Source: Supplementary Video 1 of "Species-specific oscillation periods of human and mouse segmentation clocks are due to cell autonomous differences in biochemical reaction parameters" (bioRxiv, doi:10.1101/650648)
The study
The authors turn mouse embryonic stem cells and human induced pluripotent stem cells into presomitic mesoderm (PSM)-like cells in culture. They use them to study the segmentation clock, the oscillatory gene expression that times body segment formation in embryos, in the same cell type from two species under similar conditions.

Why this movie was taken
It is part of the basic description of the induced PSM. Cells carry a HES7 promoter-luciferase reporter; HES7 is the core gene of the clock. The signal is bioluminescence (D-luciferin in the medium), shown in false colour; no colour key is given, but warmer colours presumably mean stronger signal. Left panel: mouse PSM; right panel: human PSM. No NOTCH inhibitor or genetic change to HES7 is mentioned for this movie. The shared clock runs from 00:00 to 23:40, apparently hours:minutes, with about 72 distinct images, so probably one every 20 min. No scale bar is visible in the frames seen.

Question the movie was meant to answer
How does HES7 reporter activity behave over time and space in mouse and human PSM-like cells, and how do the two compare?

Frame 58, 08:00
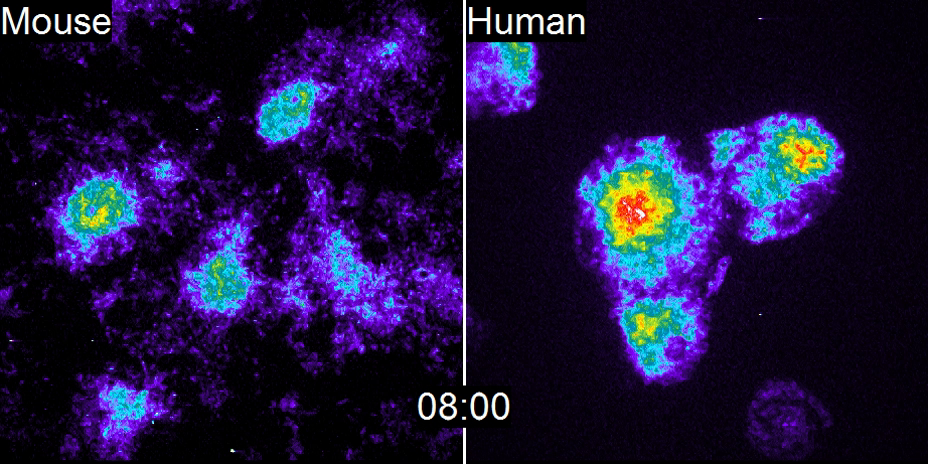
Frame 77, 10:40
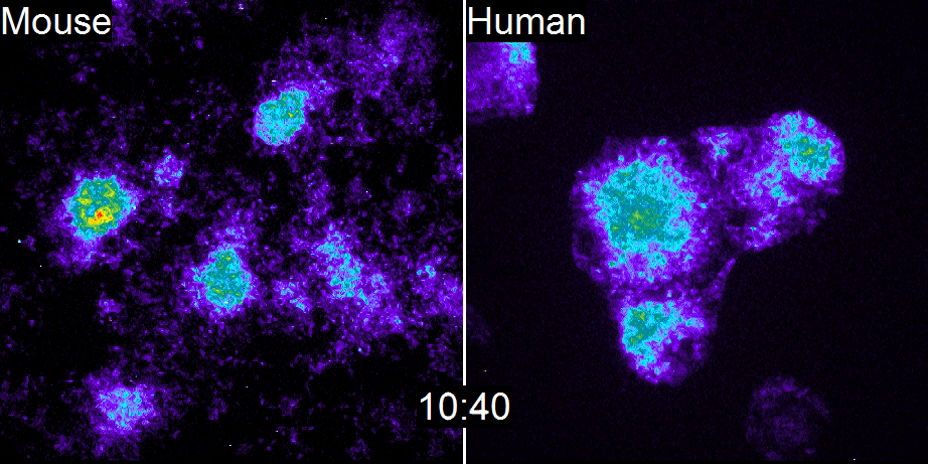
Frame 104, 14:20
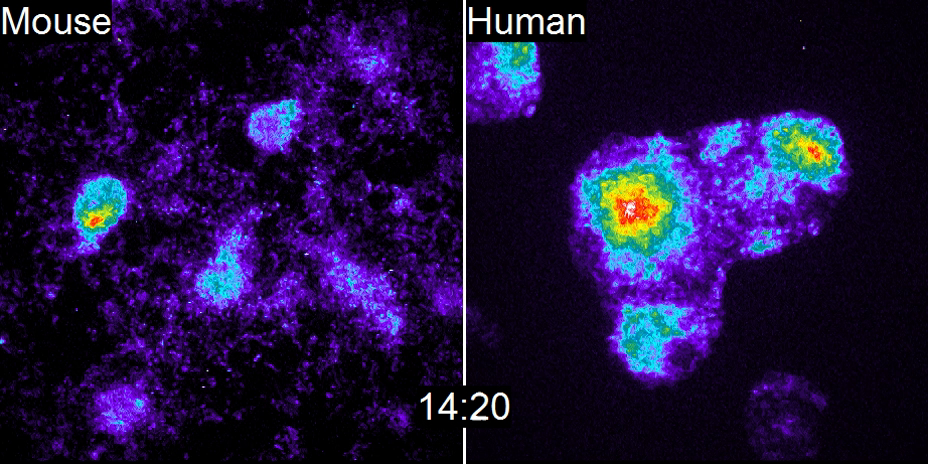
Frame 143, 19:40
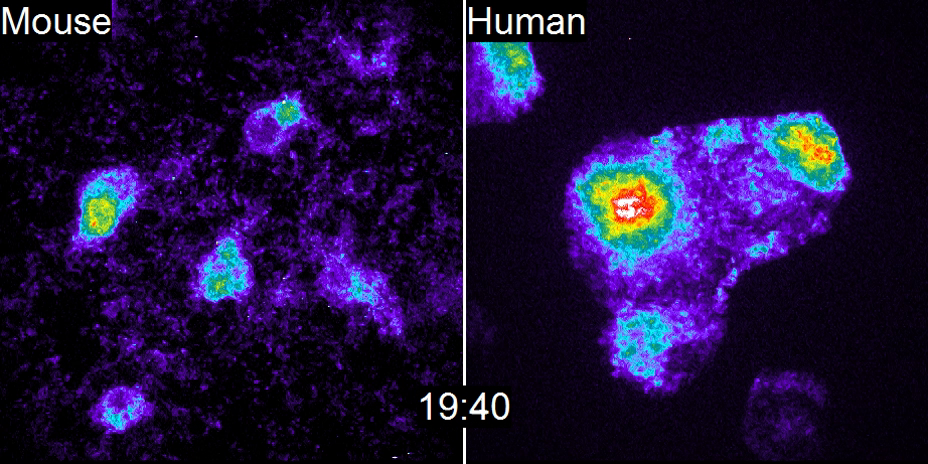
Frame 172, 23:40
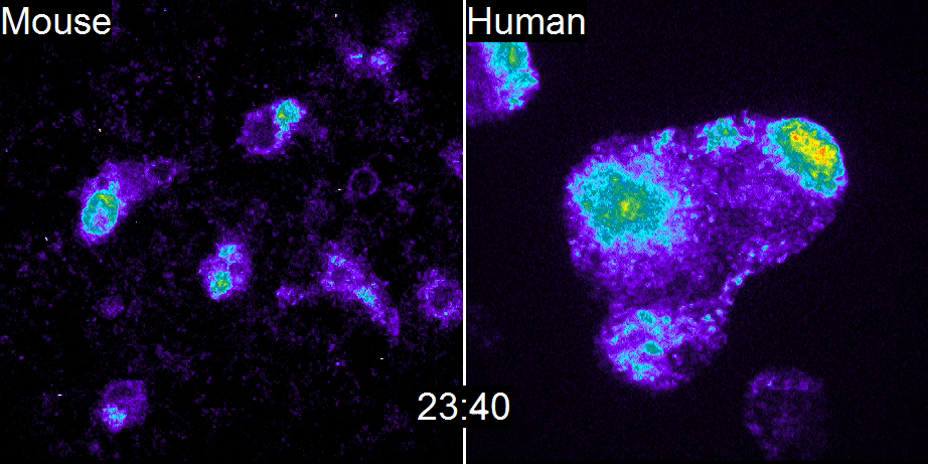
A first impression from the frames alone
The wave's presumed pacemaker core goes silent, yet rings and outward spread continue. Seen: at 07:20 and 10:00 this cluster restarts as a filled core before its flank. By 12:40-13:20 the centre dims. At 15:20, 16:00, 18:40 and 21:20 the signal returns with a dim centre from an early stage, and activity still reaches the flank afterwards (16:40, 19:20-19:40, 22:20). The notes read the ring as a wave leaving a core that has already fired. In later cycles the core hardly seems to light first at all. Inference: the core cells may have left the clock state, died or opened a lumen, while the surrounding phase gradient keeps making an apparent wave. That would argue against a core that triggers each wave, and for autonomous phase offsets or a pacemaker that has moved into the ring. The frame at 18:00 is partly filled, so complete core silence is not certain.

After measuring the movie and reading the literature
Clock waves continue after their center stops cycling
In one patch of cultured mouse embryo-like cells, the spot where each wave of clock-gene activity first appeared nearly stopped pulsing while still glowing, yet waves still ran outward from the ring around it in all three later cycles.

The cause of what follows is untested: no cell markers, depth information or ablation are available, and the case rests on one cluster in one movie.

In presomitic mesoderm, cells switch HES7 on and off every two to three hours with small delays between neighbours, so the tissue shows waves. Whether a wave needs its starting point to fire each cycle can be asked when that point fails. This movie contains such a case.

The right-hand central mouse cluster begins as a filled mound whose core and surround pulse together. From about 6 h the core peaks progressively earlier, about one hour ahead by 12.3 h, and its pulses weaken. Core and ring periods (2.40 and 2.70 h) overlap when split by sector, so a faster core is only weakly supported, and an upper cluster shows the opposite early on. By 12-18 h core amplitude has dropped over five-fold to about background, while 8 of 8 ring sectors still pulse. Two colour decodes agree, one from the paper's own bar. A small rhythm may remain at the exact centre.

The core does not go dark when it goes quiet. It holds a middle glow, brighter than the ring at two ring troughs (14.67 and 17.33 h) but not at 20.33 or 23.0 h. That explains the partly filled frame at 18:00. Rhythm is lost before light. An early lumen or dead centre fits this poorly unless out-of-focus light fills it; hollowing is plausible in the last hours. Out-of-step cells are not supported at pixel scale, but stacked cells could hide them.

The waves carry on. Three of three later ring peaks are followed by a flank peak, and timing shifts outward from the inner ring, apart from a flat outermost step at the end. They are not unchanged: the far flank weakens, slows to about 3 h and lags more. Rhythmic firing of the original core is therefore not needed each cycle, but the inner ring may be a new leader; the film cannot separate that from autonomous offsets.

Of three hollow-centred clusters, two lose core rhythm, and one, this one, keeps full ring amplitude. So no rule for such colonies is claimed.

The paper describes synchrony and period, and its kymograph crosses a different cluster. The nearest paper reports stable centres and edges that slow and stop, and finds no evident need for pacemaker cells; a review says the same of pacemakers. What is left as new is one case in which the centre fails first. The useful test is zone-resolved imaging with nuclear and death markers, T, TBX6 and MESP2 staining, and early core ablation.

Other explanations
1. A new leading site in the inner ring now triggers the waves (about 40% as the account of wave origin; compatible with core fading). For: inner ring leads outer ring by 0.1-0.2 h. Against: nothing decisive.
2. Lumen or cell death in the core (about 25% as main cause, likelier after 20 h). For: sharp round hole, rings elsewhere, core below ring level even at 20.33 and 23.0 h. Against: at 14.67 and 17.33 h the core outshines the ring, unless out-of-focus light fills it.
3. Core cells cycle out of step (about 15%). For: growing phase lead; residual late rhythm at r<3 px out of phase with the ring. Against: pixel-scale clock-band amplitude falls 0.041 to 0.008, near the coherent 0.006. Cells stacked in depth are not excluded.
4. Cells moving outward or focus drift (about 10%). For: the radius of strongest signal moves out a few pixels. Against: hole position stable, ring mean steady. No cell tracking possible.
5. Display artefact (under 3%): duplicates removed, below saturation, two decodes agree.
6. Core merely early in its cycle when the ring peaks: true around 12:40-13:20, not enough later.

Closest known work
Nearest: PMC4752819 (Tsiairis and Aulehla 2016, passages opened). Re-aggregated mouse PSM foci with centre-to-edge waves; centre stable at about 150 min while the PERIPHERY slows and stops; dependence on pacemaker cells not evident. Same: outward waves, and slowing of the outer flank. Differs: here the CENTRE loses rhythm and the ring continues. What is left as new is only this centre-first loss with later waves, in one cluster.
PMC5869006 (Matsumiya 2018, passages opened): mouse ES-derived PSM with Hes7-luciferase, waves from the focus centre, shrinking foci, later one-directional waves; no quiet centre in passages read.
PMC8048467 (review, passages opened): no special pacemaker population, so the main inference is already accepted.
PMC11643631 (zebrafish, passages opened): cell-autonomous timing suffices for the wave pattern.
PMC11165719 (model, passages opened), PMC12516320 (passages opened), PMC9789989 (passages opened, output cut): nothing matching found.

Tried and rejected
An 'extra core cycle' from counting core peaks to 22.2 h at a steady 2.43 h: rejected, since peaks after about 13 h are near background and some coincide with flank peaks.
Out-of-step core cells: not supported at pixel scale.
A general fast-core rule: maps too noisy, and the upper cluster has a slower core at 1.3-8 h.
A general 'ring survives core loss' rule: ring amplitude kept in 1 of 3 clusters only.
'About four unchanged cycles', as first drafted: narrowed to three, because the 13.32 h ring peak still had a core peak before it, and because late flank lag and period grow.
The literal 'silent' core: rejected for 12-18 h; it glows steadily and a small rhythm may remain at r<3 px.
The upper-cluster kymograph line missed the cluster and was not used.

